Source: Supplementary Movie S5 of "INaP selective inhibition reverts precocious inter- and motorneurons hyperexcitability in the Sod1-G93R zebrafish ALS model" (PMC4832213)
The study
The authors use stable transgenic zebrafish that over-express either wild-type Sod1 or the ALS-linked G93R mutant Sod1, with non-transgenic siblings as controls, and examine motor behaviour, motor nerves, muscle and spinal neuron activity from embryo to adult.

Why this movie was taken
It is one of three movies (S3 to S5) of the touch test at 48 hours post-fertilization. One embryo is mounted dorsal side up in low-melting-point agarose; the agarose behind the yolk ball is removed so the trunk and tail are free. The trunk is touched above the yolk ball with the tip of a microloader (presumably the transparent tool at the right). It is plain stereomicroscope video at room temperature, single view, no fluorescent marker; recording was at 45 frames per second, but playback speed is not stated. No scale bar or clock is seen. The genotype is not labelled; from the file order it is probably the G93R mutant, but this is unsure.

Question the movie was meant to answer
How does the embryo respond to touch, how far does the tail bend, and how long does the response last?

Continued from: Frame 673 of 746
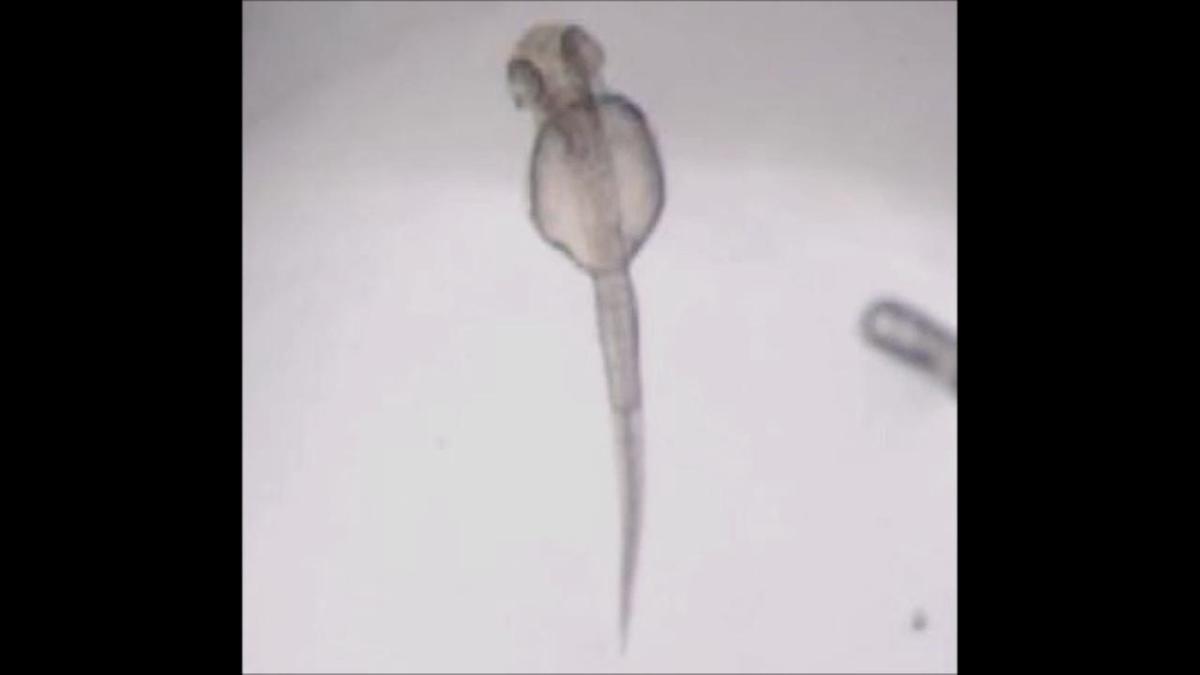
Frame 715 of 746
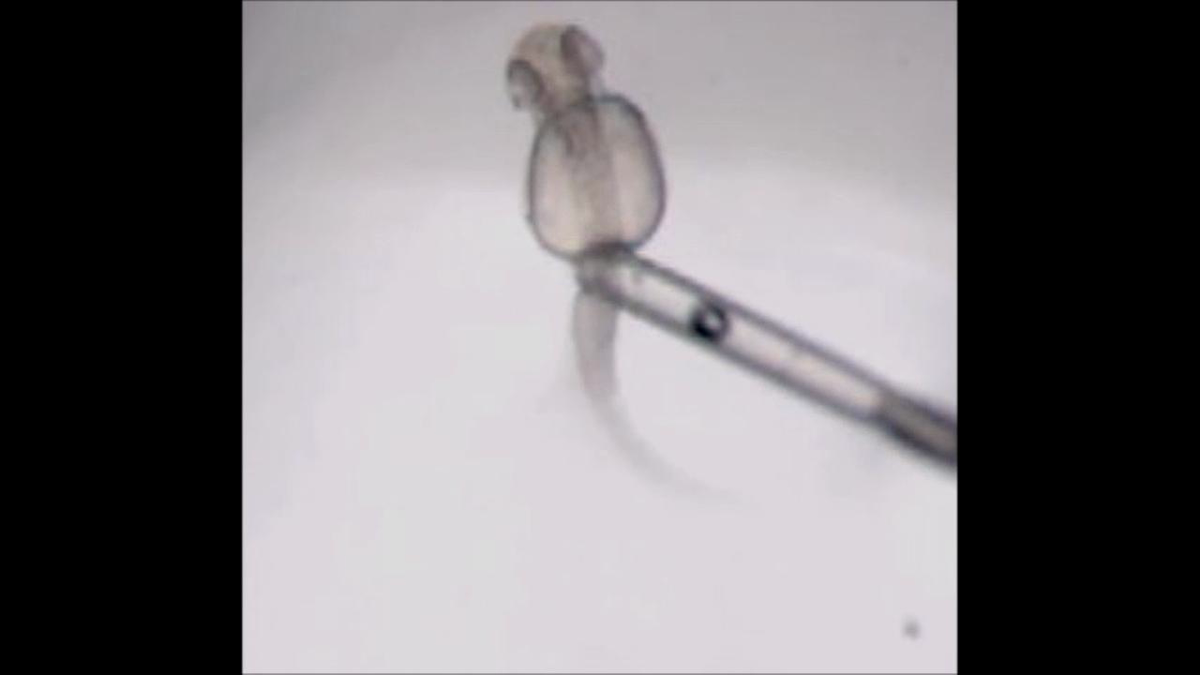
The escape circuit fires an eighth time, and the embryo is moving fast with the tool still pressed against it. The body stays at rest until contact near frame 694, and by frames 701 to 703 the trunk and tail have swung about 17 degrees away as a sharp, nearly straight lever, probably passively. At frame 705 a faint shadow spreads from the trunk farther onto the untouched side, a hint that a brief bend away begins the response. By frame 707 the tail has swept across to the tool side, against the push, so muscle on the touched flank is probably contracting.

The shadow supports the idea that earlier bends toward the tool were counter-bends after an opening bend too quick for the camera. It is weak evidence, because blended images could also produce it.

From frames 707 to 715 the tail stays on or blurs around the tool side, so no clear opposite stroke is yet seen, although strokes may fall between frames. Because contact persists, continued skin input may be adding to spinal rhythm drive, while the tool across the trunk may also hinder bending the other way. The renewed strong movement still shows no obvious fatigue.

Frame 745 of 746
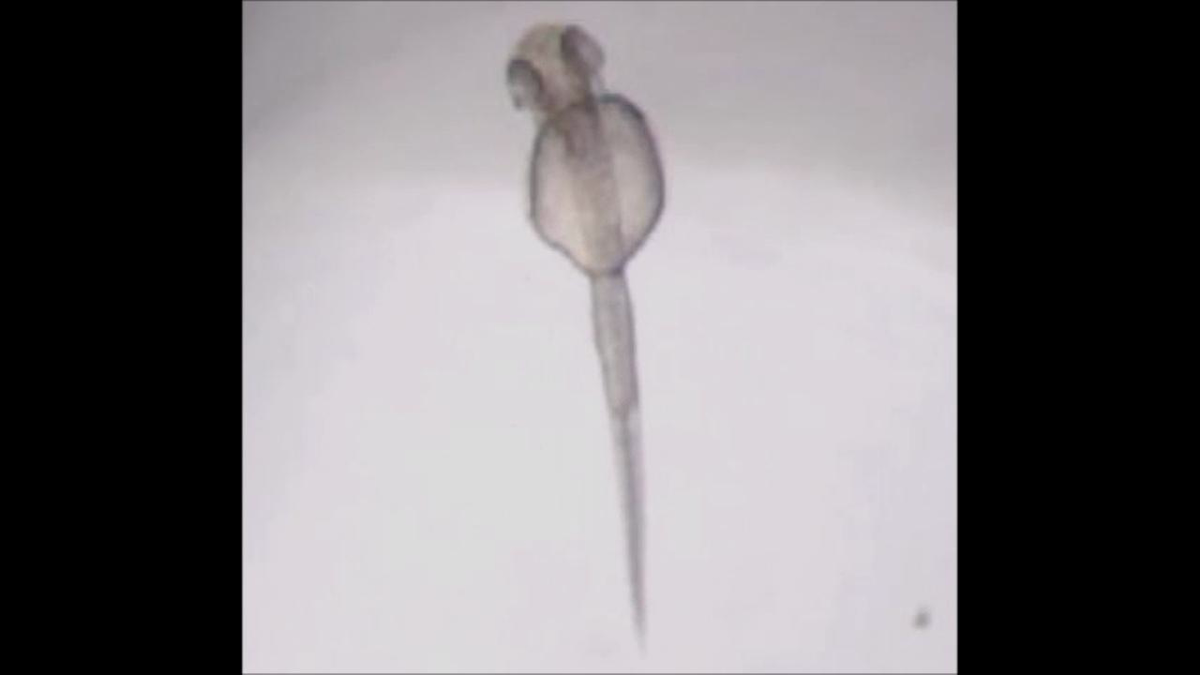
The eighth escape becomes clear alternating swimming, then fades as the embryo returns to near rest. The tail sweeps strongly to the untouched side at frames 719 to 721, back to the tool side at 725 to 729, and to the untouched side again at 731 to 733, settling frame 715's doubt about alternation. The tool has lifted away by frame 719, so spinal rhythm circuits are probably sustaining the later strokes without skin contact.

The rear trunk still bows at frames 731 to 733, but by 735 the trunk is straight and only the far tail beats. Weakening motor bursts probably still move the thin tail but no longer bend the thick trunk. At frame 737 the tail curves toward the touched side for the last time, and by 741 the body is sharp and leaning that way. By frame 745 it is almost straight, probably recentred by notochord elasticity.

Fast movement lasted about 32 frames, within the earlier range. Eight responses show large bends without progressive fatigue, but without controls, known genotype or reliable timing, they cannot show whether this embryo's response is reduced.

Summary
The embryo turns skin contact into movement through a chain known from other zebrafish work. Rohon-Beard neurons excite hindbrain and spinal escape neurons, motor neurons shorten one flank, and commissural inhibition helps the flanks alternate in swimming. The movie shows only the posture this chain produces.

A first push (frames 13-17) moved the tail about 10 degrees and drew no visible bend. Eight strong responses followed, starting at about frames 35, 137, 259, 345, 421, 491, 569 and 705. All eight bent to both sides (for example 35-39, 145-163, 347-359, 421-431, 573-579, 719-733), indicating alternating drive. The first visible bend pointed toward the tool in the first, second, third and sixth responses, and at 707 in the eighth after a faint shadow on the other side. It pointed away in the fifth; blur hid the opening in the fourth and seventh. Each time the body then fell quiet and, where its return could be followed, recentred slowly, probably through notochord elasticity. No progressive fatigue was evident.

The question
The movie answers this partly. After effective touch the embryo makes large bends, then swims. The tail passes a right angle (37, 141, 347, 573) and forms a nearly closed loop in several responses (145, 267, 353, 501, 577). The loop at 145 formed with the tool already away, so deep bending does not need extra touch. Blur hides exact peak angles.

Fast movement lasted roughly 10-40 frames per response (421-431 shortest; 259-299 and 491-531 longest). Seconds cannot be given: playback speed is unstated, some images repeat, and edits at about frames 303 and 555 interrupt timing. Passive recentring halves in about 6-7 frames before the first edit and 3-5 after it, so playback may differ between the parts. Without controls or known genotype, this movie cannot show a mutant defect.

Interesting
The body ends a swim leaning toward the side of its last visible stroke: the touched side after the first, second, sixth, seventh and eighth responses, the untouched side after the fifth. Other touch movies of the study, with other embryos, show the same pattern. Lingering tension in the muscle that contracted last could explain it, but slow passive recoil against water could too. Confidence in the pattern is fairly high, in its cause low. Recording from muscle on both sides would test it.

First visible bends often point toward the tool (35, 137, 259, 491-493). In other work, needle touch always evoked a first bend away, and exciting a single Rohon-Beard neuron usually evoked one toward the stimulus [PMC4904276]. A brief opening bend away may have been missed, as the shadow at 705 hints, or few or far-side endings were excited. Confidence is moderate for the order seen, low for its cause. Filming near 1,000 frames per second with a fine, one-sided probe would decide.

Displacement alone does not predict a response. The first push of about 10 degrees failed, while the fourth and seventh responses began after less than 3 degrees. Contact force, skin area or a changing threshold could explain this. Confidence is moderate; a force-measuring probe would test it.

Late strokes retreat toward the tail (281-297, 527-529, 735). Fading motor bursts may still move the thin tail but not the thick trunk, or trunk motor neurons may stop first. Confidence in the pattern is moderate. Paired motor nerve recordings along the body would separate these.

